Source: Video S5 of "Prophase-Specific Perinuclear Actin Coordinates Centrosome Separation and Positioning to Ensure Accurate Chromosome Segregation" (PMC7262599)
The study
The authors use drugs, protein depletion and live imaging in cultured human cells to ask which forces act on the two centrosomes before nuclear envelope breakdown, and how their position is set.

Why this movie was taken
To measure centrosome position against nuclear and cell geometry. It shows a U2OS cdk1as cell (Cdk1 sensitive to the ATP analog 1NM-PP1) arrested in late G2 with 1NM-PP1, its centrosomes already separated, then given the Eg5 inhibitor STLC. Single panel. The grey image is probably GFP-alpha-tubulin (used to segment the cell; not stated for this movie). Overlays: white line, cell boundary; yellow line, nuclear boundary (segmented from Hoechst); red and blue rings, the two tracked centrosomes (RFP-PACT; the on-screen legend calls both "Centrosome 01"); white dot, cell centroid; yellow dot, nuclear centroid. Clock in h:min, 00:00 to 01:44. Scale bar 10 µm.

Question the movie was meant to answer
After Eg5 inhibition, how does each centrosome's position relative to the other, the nuclear centroid and the cell centroid behave over time?

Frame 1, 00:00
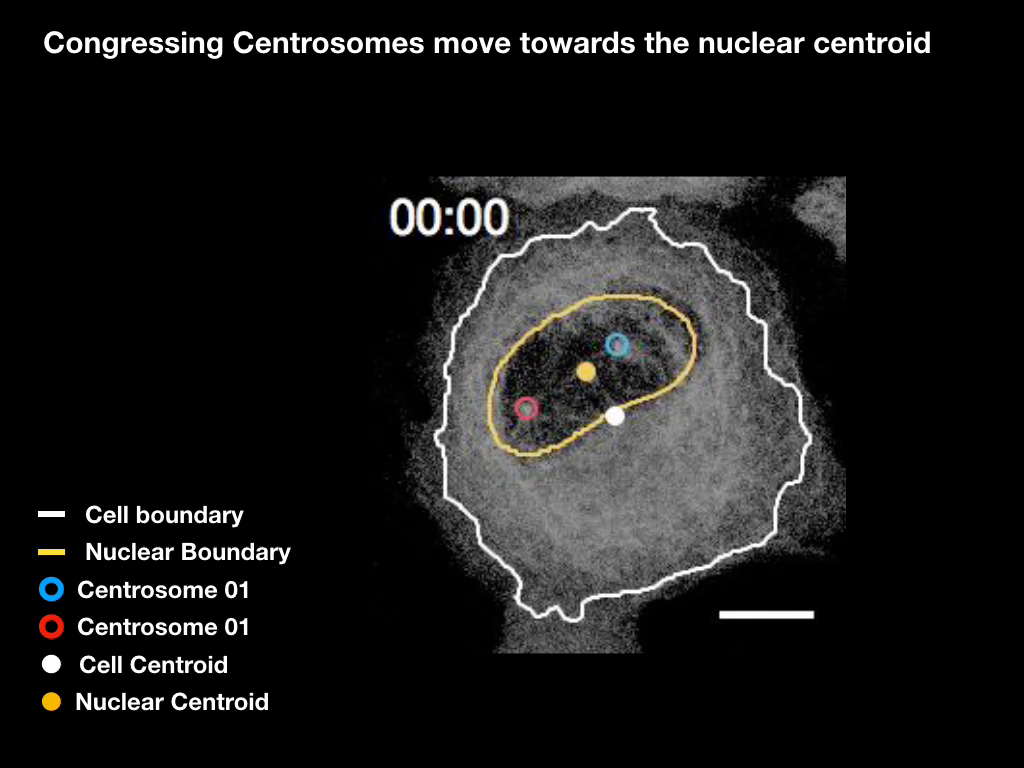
This U2OS cell is held at the G2/M border, its duplicated centrosomes already apart but its nucleus still closed. Blocking Cdk1as with 1NM-PP1 prevents mitotic entry, and the dark, sharply bounded nucleus, which still excludes the cytoplasmic signal (probably tubulin), fits an intact envelope.

Each centrosome nucleates microtubules. From other work, Eg5, a tetrameric plus-end-directed kinesin, slides antiparallel microtubules from the two asters apart, while dynein at the nuclear envelope and cortex, minus-end-directed motors, actin and microtubule pushing can move or anchor centrosomes. STLC removes Eg5's outward push, so any later movement will show which forces remain and what reference they follow: the other centrosome, the nucleus or the whole cell.

The two centrosomes sit about 12 µm apart in projection, roughly along the nuclear long axis and on opposite sides of the nuclear centroid. They overlie the nuclear area, so they are probably on the envelope above or below it; height is not visible. The arrangement is unequal: one is about 4 µm from the nuclear centroid, the other about 7 µm. The nucleus is off-centre, leaving its centroid 5–6 µm from the cell centroid, which lies at the nuclear edge. That offset lets this cell distinguish nuclear from cell centring. A single frame cannot yet show any response to STLC.

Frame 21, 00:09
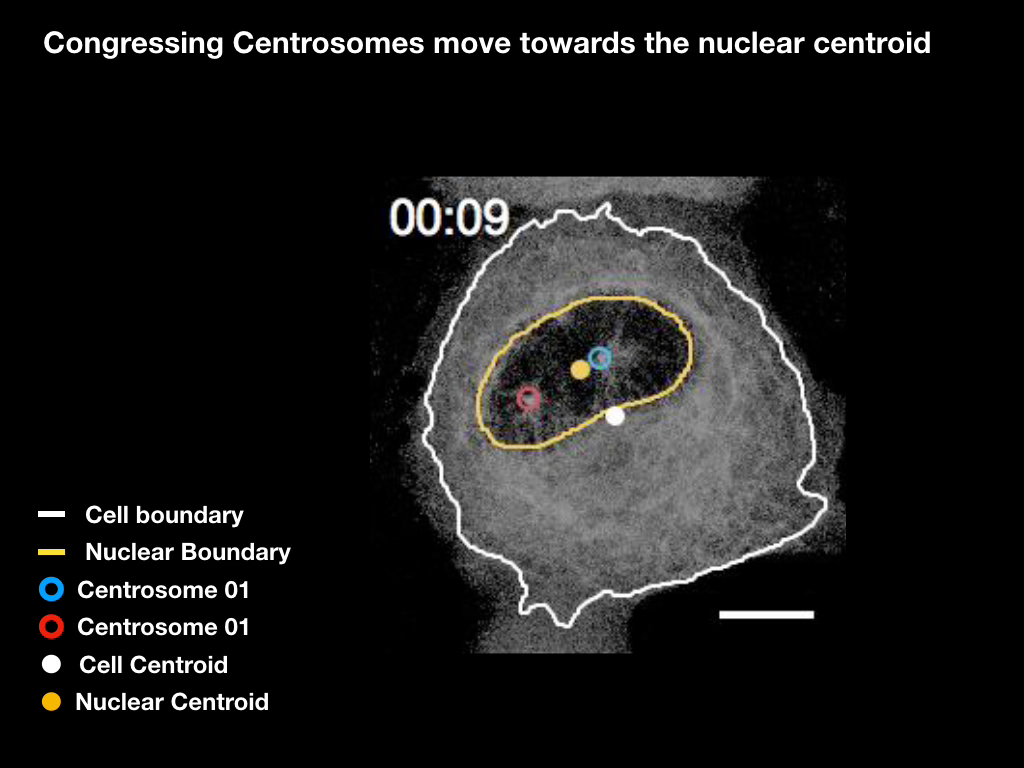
With Eg5 blocked, the centrosomes draw closer over these first minutes, as expected if continued Eg5 push helps to hold them apart in this G2-arrested cell. Separation falls from about 12 to 11 µm by 00:04, then to about 9 µm by 00:09. Two steps are too few to tell a lasting collapse from ordinary fluctuation. The inner centrosome moves most, going from about 4.4 to 2.4 µm from the nuclear centroid. The outer one closes less, from roughly 7.4 to 6.5 µm.

Net movement of tenths of a micrometre per minute is far slower than free motor stepping, fitting whole asters being dragged by opposing forces. Minus-end motors, actin or unbalanced microtubule pushing could drive it; this movie cannot separate them. Fine filaments now radiate near the inner centrosome, supporting tubulin as the grey signal, while the nucleus still excludes it.

Both approach the nuclear centroid more than the cell centroid, but it lies almost between them, so simple mutual attraction would look similar so far.

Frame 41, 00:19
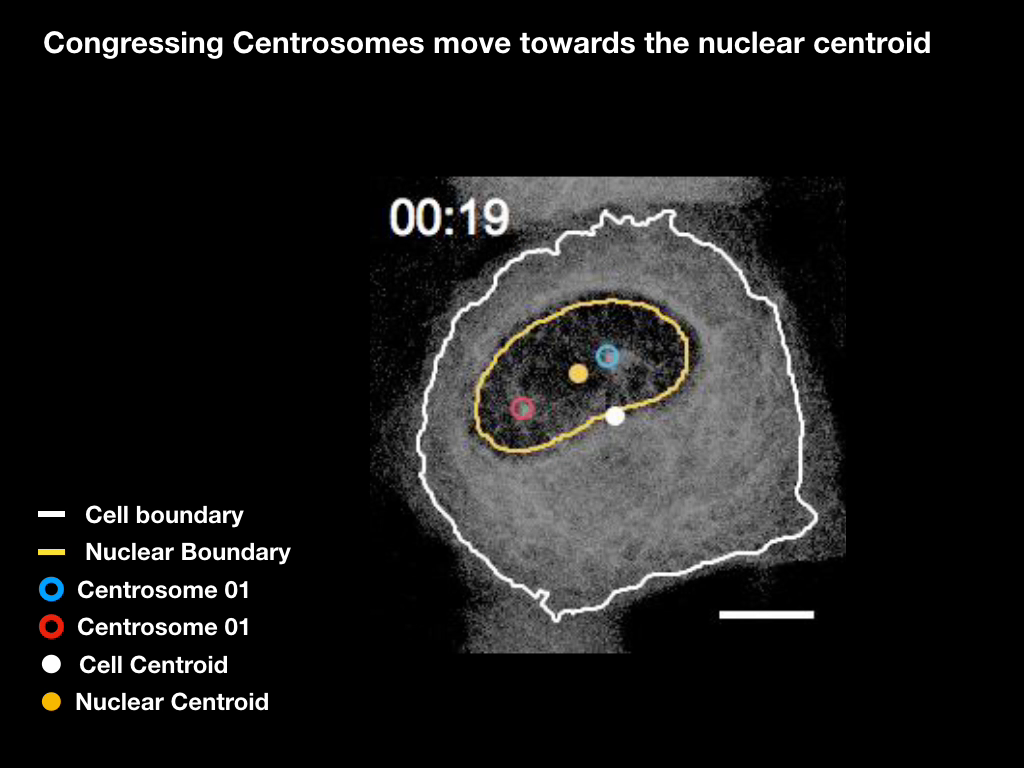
The centrosomes give back most of their early approach, so closing is not a steady collapse in this cell. Separation rebounds from about 9 to 10.5 µm by 00:14 and then holds near 10.7 µm. The inner centrosome backs away from the nuclear centroid, from about 2.4 to 3.6 µm, and the outer one goes from about 6.5 to 7 µm. The 00:09 dip therefore looks like a fluctuation.

With Eg5 nominally blocked, outward force must still exist. Dynein pulling at the envelope or cortex, microtubule pushing, or Eg5 not yet fully inhibited could supply it; the movie cannot say which. Filaments still radiate from both centrosomes, so the asters remain able to transmit such forces.

The nucleus still excludes the probable tubulin signal, consistent with continued G2 arrest. Neither centrosome gets closer to the cell centroid, so no centring on either reference is evident yet.

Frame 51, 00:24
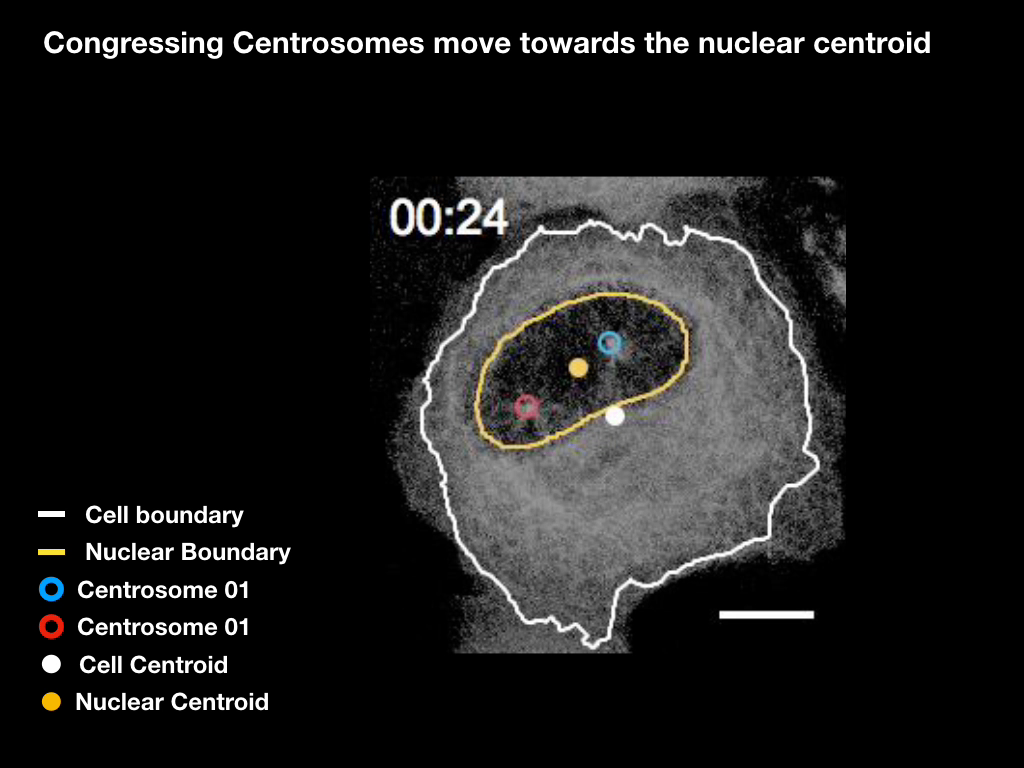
The two centrosomes now move unequally, which argues against a simple spring-like attraction between them. Relative to the nucleus, the inner centrosome travels about 1.1 µm toward the margin farthest from the cell centroid, going from about 3.6 to 4.4 µm from the nuclear centroid. The outer one shifts only about 0.5 µm. Separation therefore widens slightly, from about 10.7 to 11.3 µm.

A faint filament streak, probably microtubules, trails from the inner centrosome toward the cell centroid. Pushing from that side, or dynein pulling from ahead, could explain the motion; the movie cannot separate them.

The inner centrosome's distance from the cell centroid rises from roughly 6.5 to 8 µm, which gives no support for cell centring. Part of that rise is not centrosome movement, because the view is re-centred on a cell centroid that shifts whenever the outline is redrawn. The outer one barely nears the nuclear centroid, so sustained nuclear centring is not visible either. The nucleus remains closed.

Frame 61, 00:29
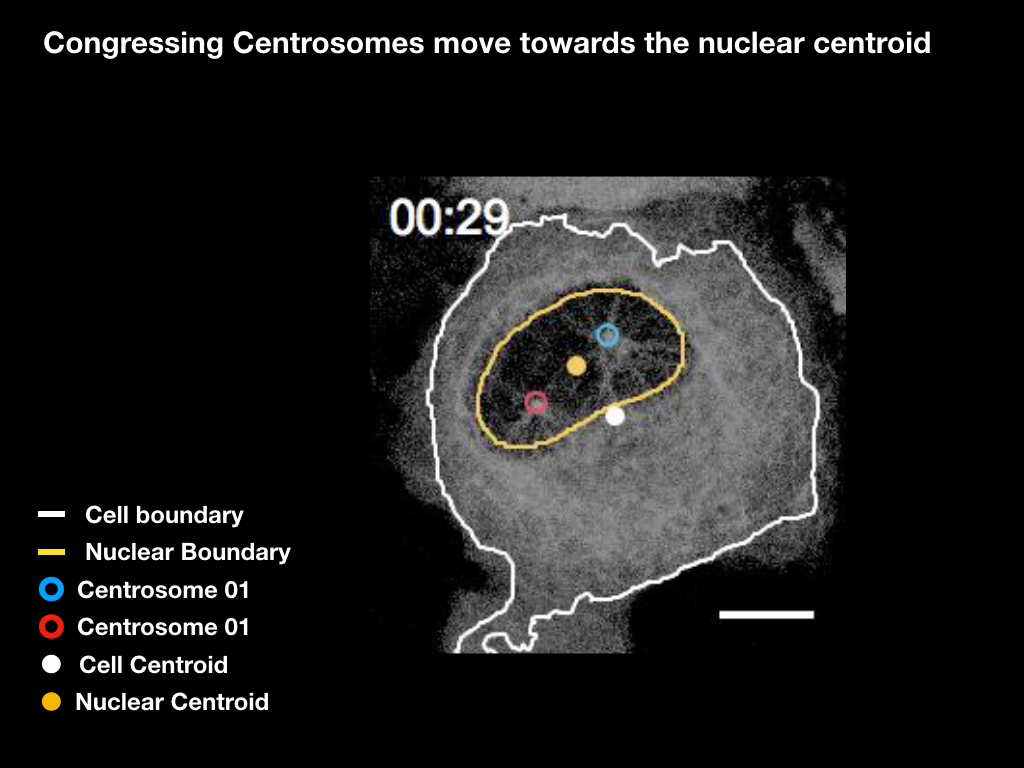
The outer centrosome now moves inward, about 1.2 µm in five minutes relative to the nucleus, from roughly 6.9 to 5.9 µm from the nuclear centroid. The inner one stays almost still on the nucleus, about 4.5 µm from its centroid, so only one aster is moving. Their separation shrinks from about 11.3 to 10.4 µm, and the two distances to the nuclear centroid become less unequal. That would fit nuclear centring of the outer centrosome, but its partner lies in nearly the same direction, and the step is no larger than earlier fluctuations.

The cell outline now extends into a possible neighbour, which displaces the cell centroid. The small rise in the inner centrosome's distance from it, from about 8 to 8.6 µm, therefore needn't be movement, and cell centring still isn't seen for it.

Microtubules (probable tubulin signal) radiate more clearly from both centrosomes, reaching the nuclear margin around the inner one. They probably run over a still-closed envelope, where dynein or pushing against surrounding structures could move each aster separately. Their sharper appearance could reflect focus rather than growth.

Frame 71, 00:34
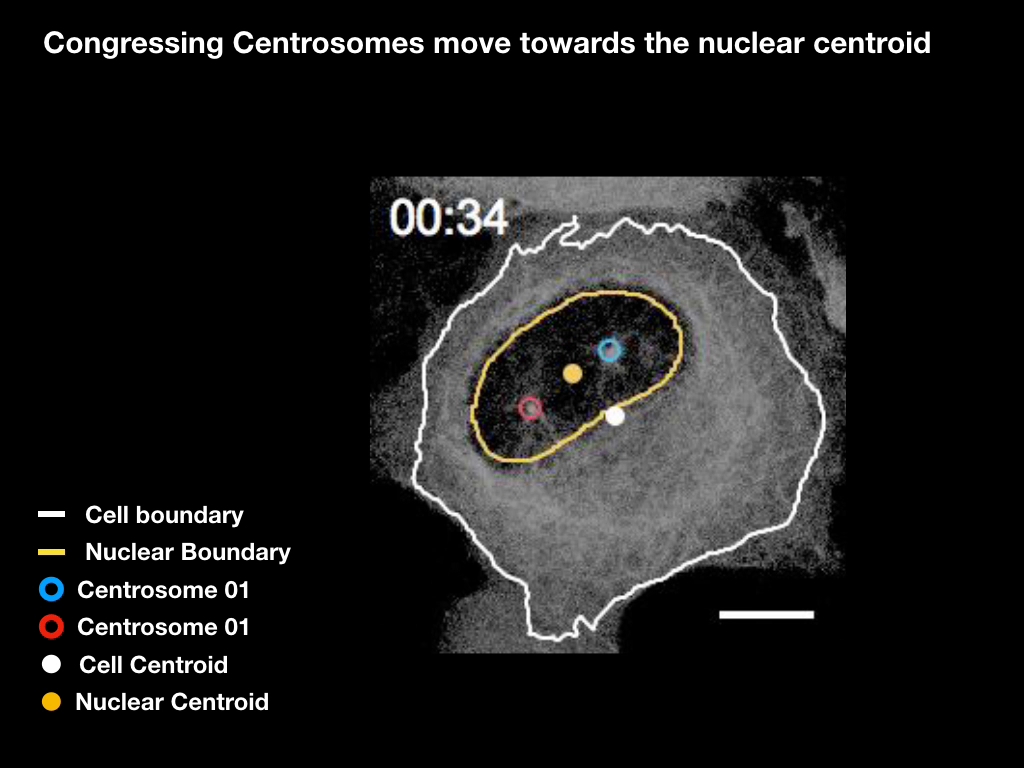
The centrosomes change position without closing on each other: separation stays near 10.5 µm, and their distances to the nuclear centroid hold at about 4.6 µm (inner) and 6 µm (outer). The outer centrosome keeps its place on the nucleus to within about 0.3 µm, as it would if held to the envelope, perhaps through dynein or other nuclear anchorage, though balanced forces would look the same.

The inner centrosome moves about 1 µm relative to the nucleus, mostly sideways. This swings the pair's axis by about 7 degrees, while the nuclear long axis turns about 5 degrees the other way, so the two come nearly into line. A sideways step at constant distance fits neither nuclear centring nor mutual attraction, so local forces on that aster probably caused it.

The inner centrosome's distance from the cell centroid falls from 8.6 to 7 µm and its partner's rises slightly. The outline has been redrawn away from the possible neighbour and the view re-centred, so these changes say little about cell centring. The microtubules look fainter, possibly from a focus change.

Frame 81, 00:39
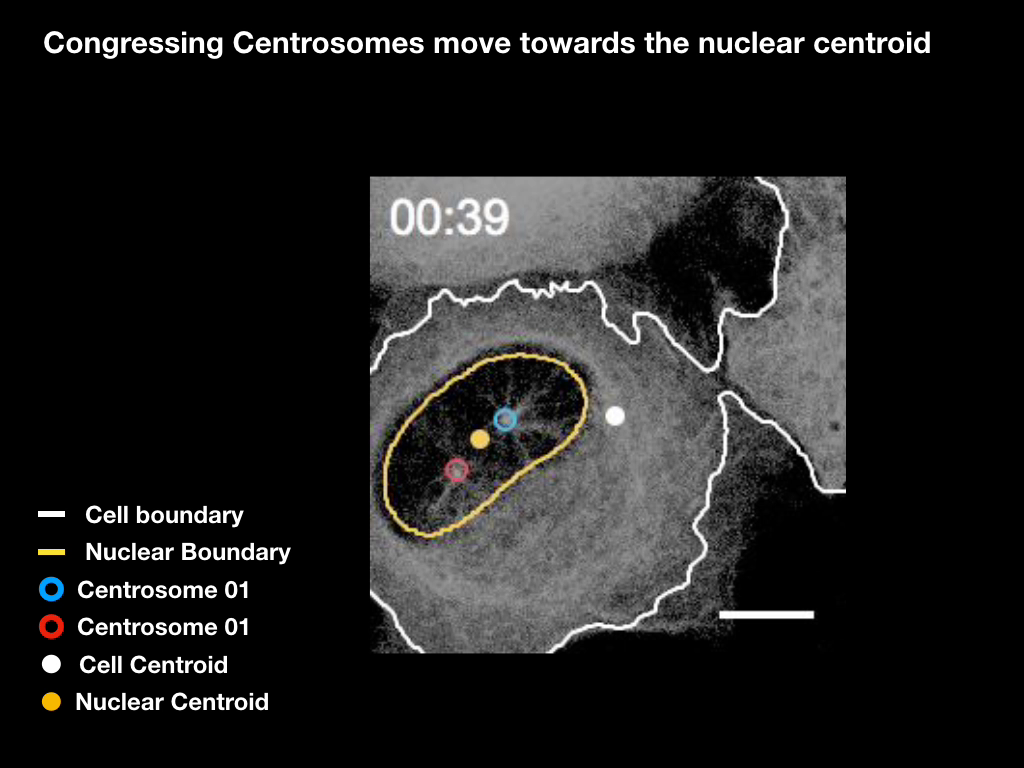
The centrosomes now approach each other and the nuclear centroid together, the strongest convergence so far. Separation drops from about 10.5 to 7.5 µm in five minutes, below the 00:09 dip. The inner centrosome goes from about 4.6 to 3.4 µm from the nuclear centroid, the outer from 6 to 4.2 µm. Whether this persists is not yet known. The nuclear centroid lies almost on the line between them, so nuclear centring and mutual attraction still predict the same motion.

The clearest microtubules (probable tubulin signal) extend from each aster toward its own end of the still-closed nucleus, away from the partner. They could push the asters inward, though dynein or actin could also contribute.

The cell outline now takes in a neighbour, so the jump in cell-centroid distances is a segmentation error. The whole view moves with that false centroid; only motion relative to the nucleus is trustworthy here.

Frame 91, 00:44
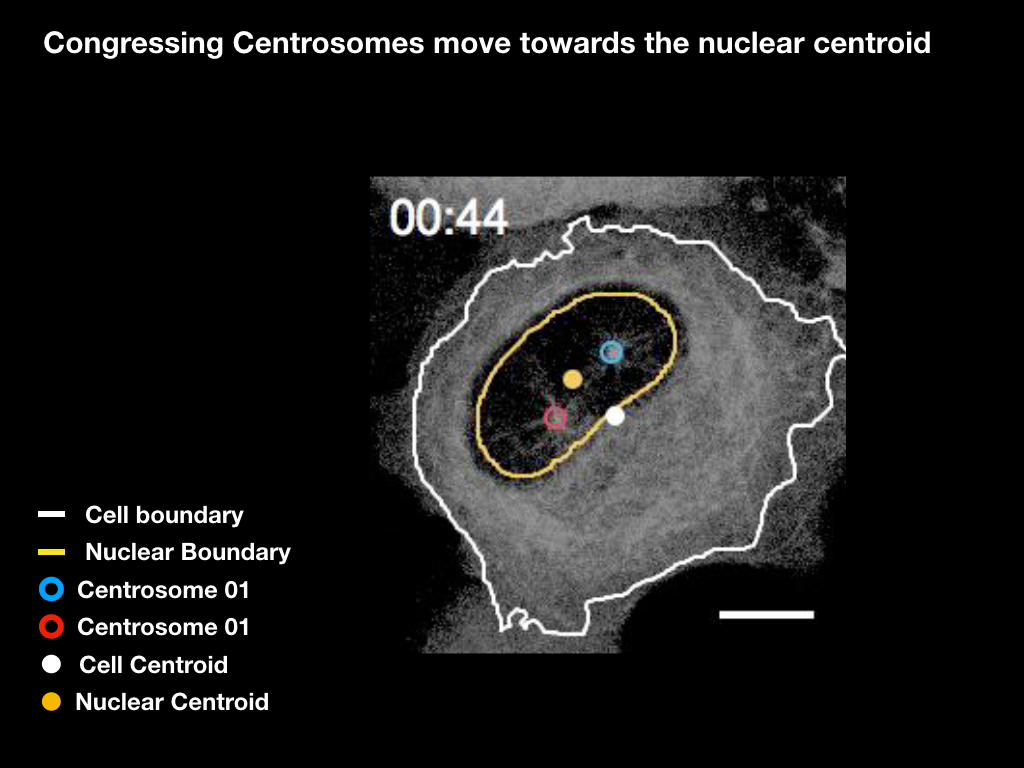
The convergence partly reverses, so the centrosomes are still fluctuating rather than locking onto the nuclear centre. Their separation widens from about 7.3 to 9.1 µm. Most of the outward step belongs to the original inner centrosome, which slides back toward its end of the nucleus, from about 3.3 to 5.1 µm from the nuclear centroid. Its partner goes only from about 4.1 to 4.4 µm, moving roughly 1 µm mostly sideways, and is now the nearer one.

This unequal motion suggests each aster responds to its own local forces, perhaps changing dynein anchorage or microtubule contacts, or residual Eg5. Around the partner, microtubules (probable tubulin signal) now extend inward as well as toward its nuclear end, which weakens a simple picture of push from the ends alone.

Separation nevertheless remains below the initial 12 µm. The outline again follows this cell, and its centroid is back at the still-closed nucleus's edge, confirming that the 00:39 jump was a segmentation error.

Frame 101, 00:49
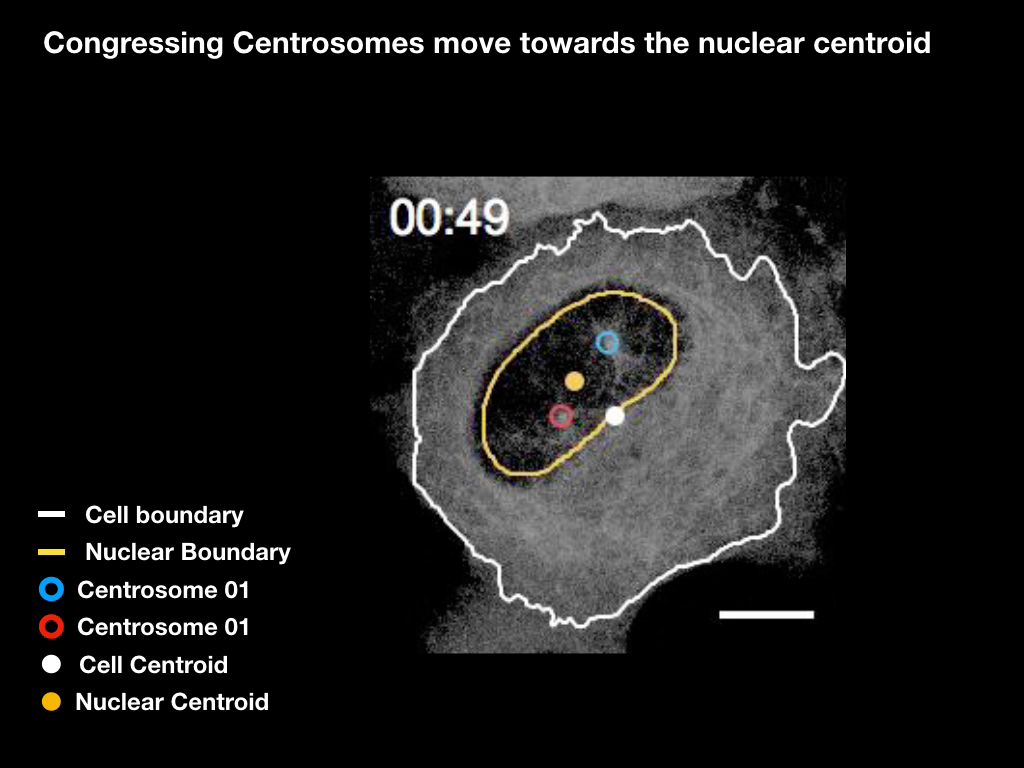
The two centrosomes hold their spacing at about 9.2 µm while each keeps moving, so a steady separation here doesn't mean the asters are stationary. The original outer centrosome edges inward, from about 4.4 to 3.9 µm from the nuclear centroid. Its partner moves roughly 1.5 µm, mostly sideways across the nucleus, going from about 5.1 to 5.4 µm and swinging the pair's axis about 10 degrees away from the nuclear long axis. One nears the nuclear centre as the other drifts off slightly, so joint nuclear centring isn't visible in this interval, and the small inward step is within earlier fluctuations.

Microtubules (probable tubulin signal) fan out from the sideways-moving centrosome, most clearly behind it toward the nuclear margin on the cell-centroid side. Pushing from there would fit its motion, but dynein pulling from ahead would look the same. It recedes from the cell centroid as its partner nears it, again showing no shared cell centring. The nucleus still excludes the signal, consistent with continued G2 arrest.

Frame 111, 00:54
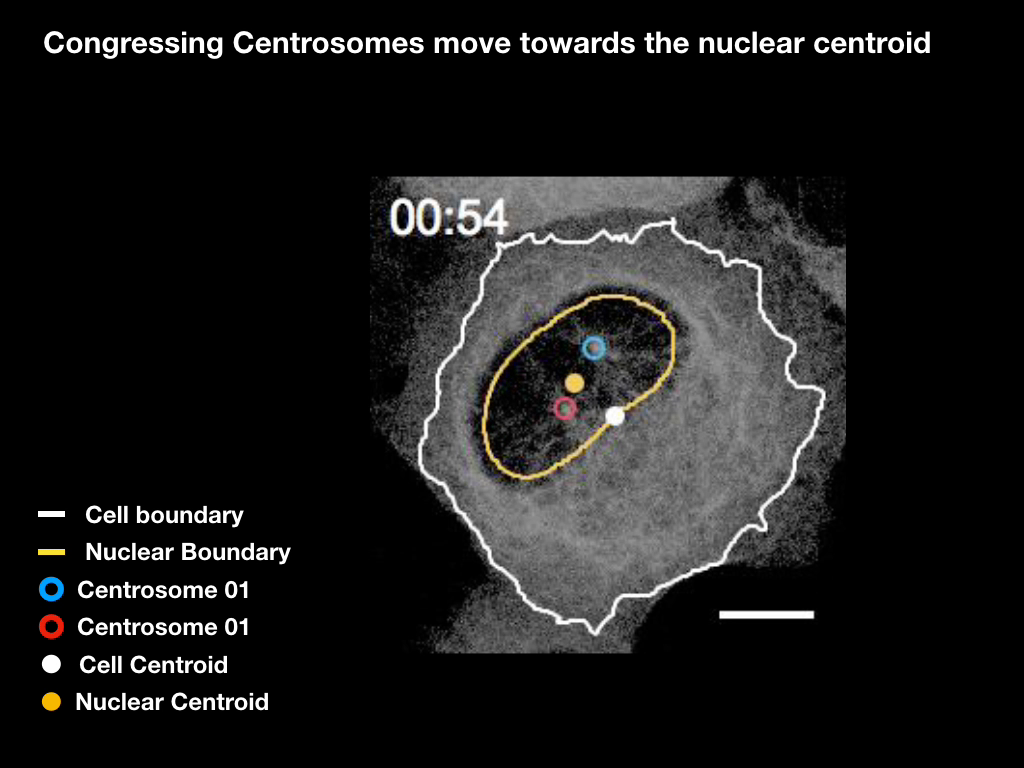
The centrosomes converge again, and both approach the nuclear centroid: separation falls from about 9.1 to 7.1 µm, matching the short-lived minimum at 00:39. The original inner centrosome travels furthest, about 1.7 µm, reaching roughly 4.2 µm from the nuclear centroid (from 5.4). Its partner moves about 0.9 µm and reaches about 2.8 µm, its closest approach so far. The nucleus barely shifts or changes shape, so the asters move relative to it rather than being carried.

A second close approach suggests a net inward tendency beneath the fluctuations, though the 00:39 approach partly reversed. The nuclear centroid again lies almost on the line between them, so mutual attraction remains possible. Neither centrosome nears the cell centroid by more than about 0.4 µm, giving little support to cell centring.

Faint microtubules (probable tubulin signal) extend from each aster toward its own nuclear end, behind the motion. Pushing from there would fit, but dynein or actin could contribute.

